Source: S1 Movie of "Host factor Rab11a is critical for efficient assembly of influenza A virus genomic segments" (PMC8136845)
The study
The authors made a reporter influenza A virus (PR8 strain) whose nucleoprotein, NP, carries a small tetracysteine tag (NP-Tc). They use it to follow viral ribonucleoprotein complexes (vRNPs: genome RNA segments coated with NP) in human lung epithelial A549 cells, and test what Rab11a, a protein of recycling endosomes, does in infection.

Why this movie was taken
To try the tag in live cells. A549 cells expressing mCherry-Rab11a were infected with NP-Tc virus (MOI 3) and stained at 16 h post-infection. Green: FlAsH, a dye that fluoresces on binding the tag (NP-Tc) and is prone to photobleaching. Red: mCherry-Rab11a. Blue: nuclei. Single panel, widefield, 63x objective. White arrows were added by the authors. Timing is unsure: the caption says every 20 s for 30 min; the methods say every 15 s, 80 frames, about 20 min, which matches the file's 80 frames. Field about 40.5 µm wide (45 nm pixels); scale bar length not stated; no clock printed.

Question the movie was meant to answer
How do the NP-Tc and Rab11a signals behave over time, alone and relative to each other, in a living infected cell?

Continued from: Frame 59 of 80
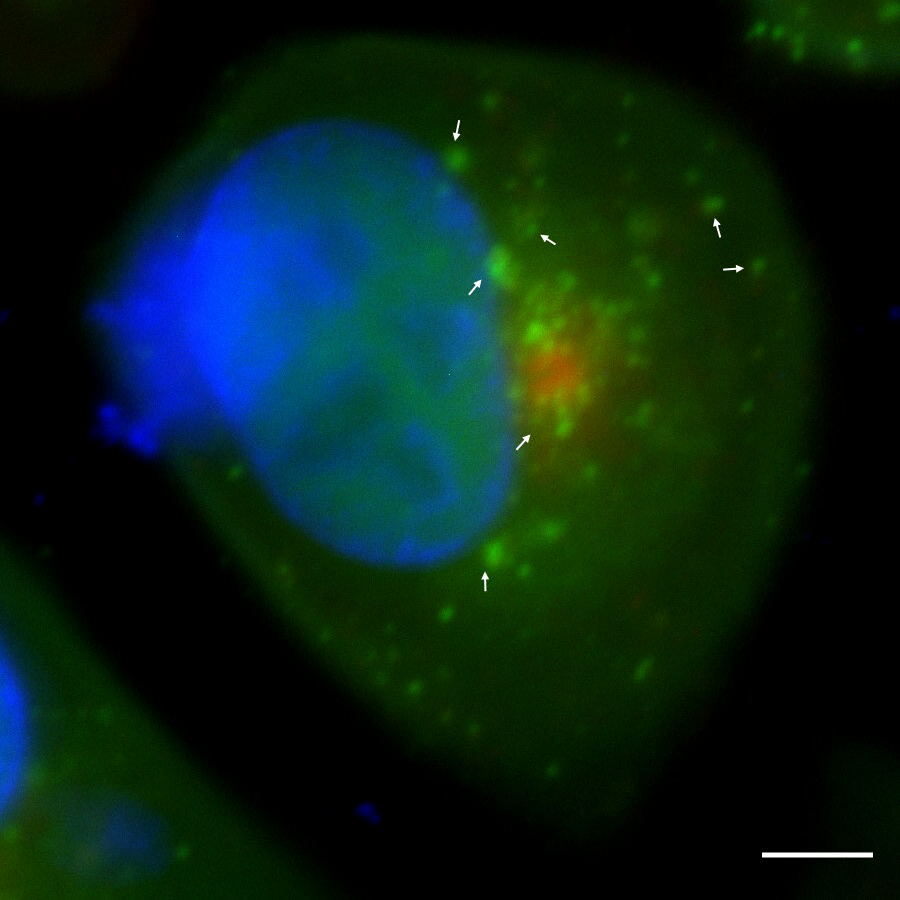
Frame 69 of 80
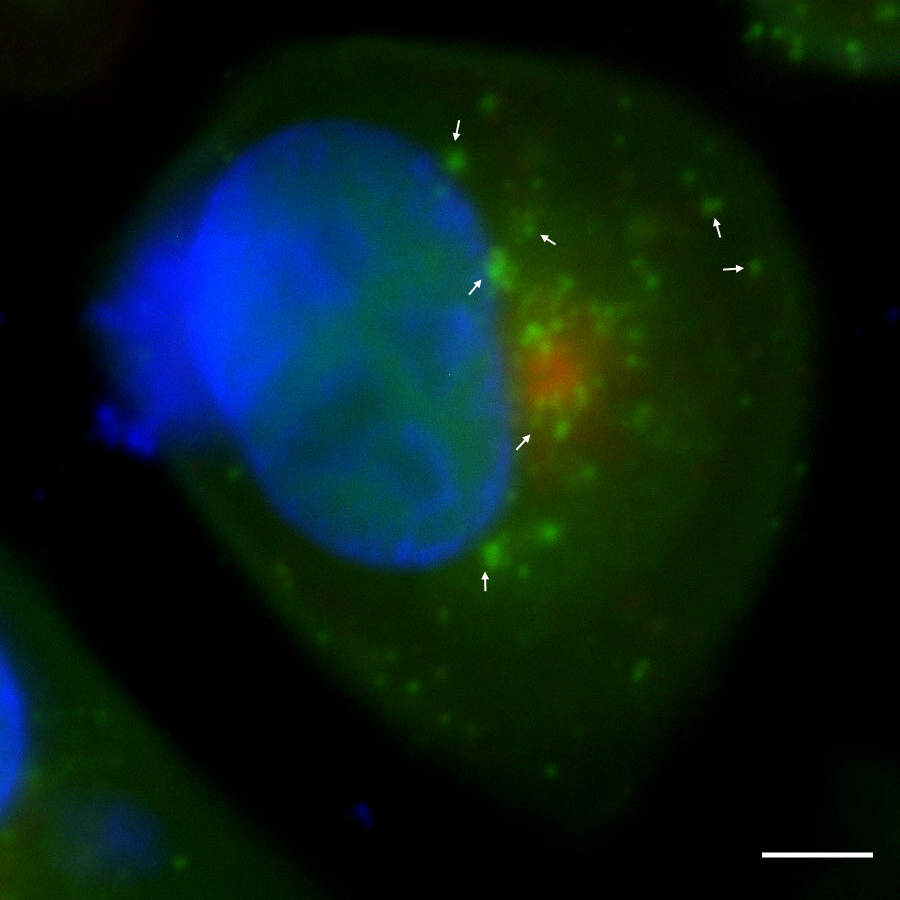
The NP store around the Rab11a hub continues to lose signal slowly but keeps its layout, so these 150-200 s bring no renewed build-up or visible outward shipment. Hub foci, envelope focus and diffuse NP-Tc haze dim together, which makes FlAsH bleaching a larger part of the loss than the uneven release I favoured last time. The Rab11a core stays compact, with NP clusters still around its rim.

Local behaviour still varies. Next to the focus below the nucleus, an elongated NP cluster becomes rounder and stands out better, as if its parts drew together, though a depth change could do the same. A small focus in the lower cytoplasm fades almost in place while its neighbours remain, so dispersal or vertical movement is likelier than bleaching alone.

The NP focus near the cell margin keeps weak Rab11a signal on the same side. Most peripheral foci shift only about 0.1-0.2 µm, much like the debris, so they remain confined.

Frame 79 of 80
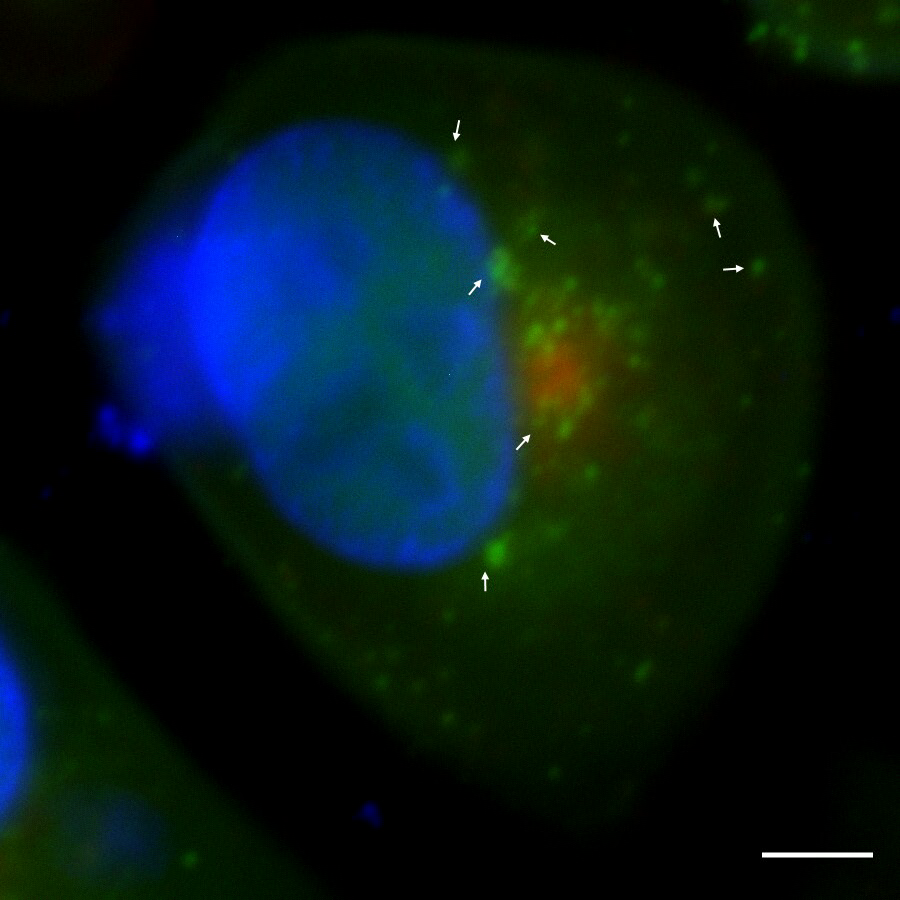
The cell keeps its NP store around the Rab11a hub, while individual vRNP-like clusters elsewhere drop out at different rates. The cluster beside the focus below the nucleus, which had just become rounder, stays clear for most of this 150-200 s and then loses nearly two thirds of its contrast in the last 15-20 s interval (frames 78-79), so that compaction was short-lived. The focus itself, only about 2-3 µm away, stays bright and becomes more compact, which argues against bleaching alone. It does not brighten as its neighbour fades, and no new focus of similar strength appears in the cell, so transfer of the cluster intact is unlikely. Break-up or a local depth change could explain the loss, and a quick run out of focus remains possible. Another focus farther up the nuclear edge fades progressively, as does one near the upper cell margin, without visible departure.

Rim NP foci still surround the Rab11a core, which holds its place while its own signal slowly fades. Most other foci move little beyond a shared shift of roughly 0.1-0.2 µm. Overall, the movie shows a lasting NP-Rab11a neighbourhood with mostly confined foci, one slow paired shift near the margin and several abrupt local losses, but no resolved delivery of vRNPs from the hub to the plasma membrane.

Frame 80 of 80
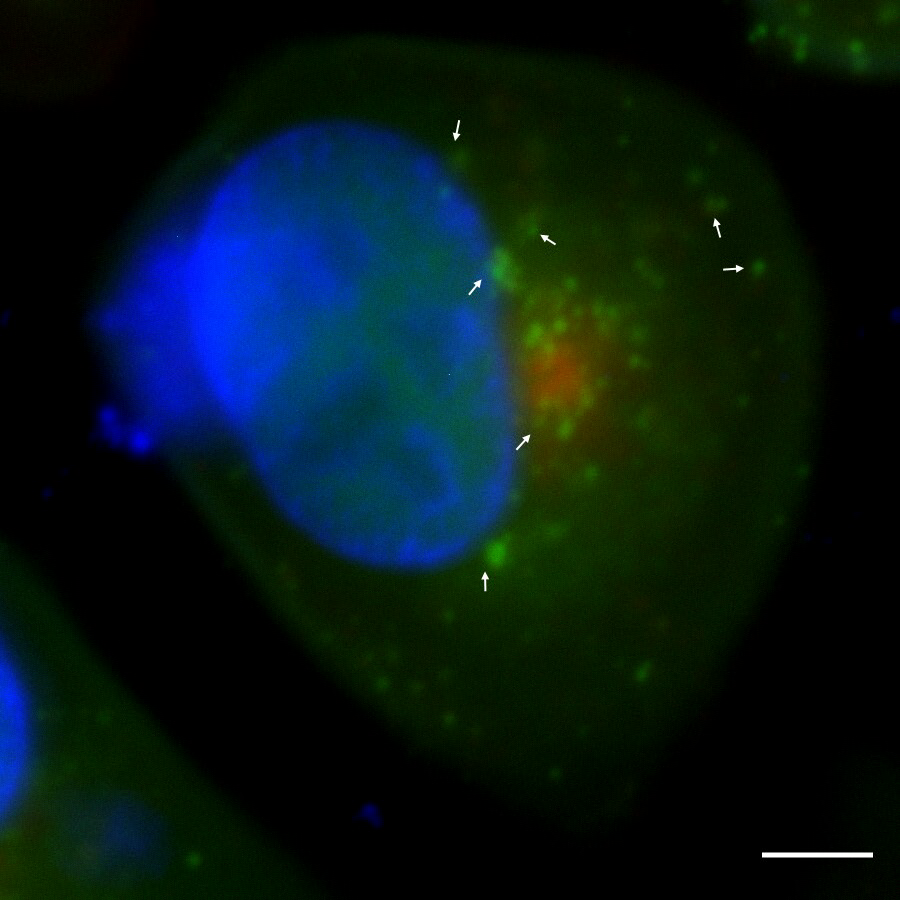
The infected cell does not visibly change over this last 15-20 s. NP foci still surround the compact Rab11a core, and the foci at the nuclear envelope and below the nucleus keep their places. The cluster that nearly vanished beside the lower focus has not recovered, so a single-frame flicker is less likely, though break-up, a quick run or a depth change all remain possible. A pair of foci outward from the hub looks fainter and less distinct, but this is no larger than ordinary frame-to-frame variation.

A few peripheral foci shift about 0.2 µm, and one in a neighbouring cell does the same, which still fits confined jiggling. At this late stage, vRNP-like material is mostly held near recycling membranes or wandering locally. With sampling this sparse, brief motor runs would go unseen, so the movie cannot rule out Rab11a-driven transport.

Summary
In infection, vRNPs made in the nucleus are exported, and other work shows that their polymerase engages active Rab11a on recycling membranes on the way to the budding sites (PMC3120830, PMC8906434). At 16 h, this cell has strong NP signal over the nucleus, diffuse cytoplasmic NP, scattered vRNP-like foci and a juxtanuclear Rab11a hub, probably pericentriolar. With 15-20 s per frame, all NP-Tc signal rises about 2.6-fold over the nucleus by frame 7 (1.5-2 min) while Rab11a and DNA do not, so this is a FlAsH or channel effect. It then falls steadily, probably from bleaching. NP foci become distinct by about 2-3 min (frame 9) and form a partial ring around the hub by 4.5-6 min (frame 19). Isolated foci strengthen without narrowing and Rab11a spots do not sharpen, so local gathering is likelier than a focus shift, though extra FlAsH labelling could contribute. The ring keeps its layout to the end (20-26 min), while its clusters gain and lose signal separately. Rab11a holds its position but loses over 40% of its hub signal, probably by bleaching. Most foci wander only a few tenths of a micrometre. Abrupt local losses occur at frames 33-35, 41-42, 55-56 and 78-79.

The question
Partly. Alone, NP foci persist for minutes, mostly confined, and sometimes regroup or vanish; Rab11a keeps one hub with faint peripheral spots. Together, NP foci gather around and partly over the hub (frames 19-80). Outside the hub, Rab11a spot signal at NP foci is about 1.6 to 3.8 times that at points 0.6-0.8 µm away, so the overlap is more than chance. Near the margin, one NP focus builds on a Rab11a structure already present in frame 1 and stays with it to the end; another creeps together with a Rab11a spot by about 0.4-0.6 µm (frames 19-29). This supports real association, though not direct binding. No fast coordinated run and no delivery to the plasma membrane is resolved. Published vRNP runs last about two seconds (PMC3120830), so they would fall between frames, and Rab11a-driven transport is neither shown nor excluded. The confinement agrees with reports that infection slows and arrests Rab11a (PMC6946661) and detaches Rab11a endosomes from microtubules (PMC10695400).

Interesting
1. NP foci sit mainly on a rim about 1.5-2.5 µm from the centre of the Rab11a core (frames 19-80). vRNPs might occupy a distinct rim domain, or wait beside the hub. The layout is fairly certain, the cause is not. Super-resolution imaging with a centrosome marker, genome-segment FISH and Rab11a depletion would test it.

2. Single clusters lose 40-65% of their contrast within one interval while neighbours persist (frames 41-42, 55-56, 78-79), and after the two largest losses no equally bright focus appears elsewhere. Another hub cluster nearly doubles in two intervals (frames 13-15). Break-up, exchange or a depth change fits better than transfer of an intact cluster; viral inclusions elsewhere do fuse and divide (PMC6456594), but light damage to a dye-loaded compartment is also possible. I am confident of the signal steps, not their mechanism. Fast volumetric imaging at lower light, with and without nocodazole, would separate these.

3. The NP haze over the nucleus has large round darker patches that keep their places (frames 1-80). They are possibly nucleoli that exclude NP, which would mean much of the haze is truly nuclear this late in infection. Confidence is moderate, as an uneven cell above or below could mimic them. Confocal sections with a nucleolar marker, and CRM1 inhibition, would test it.

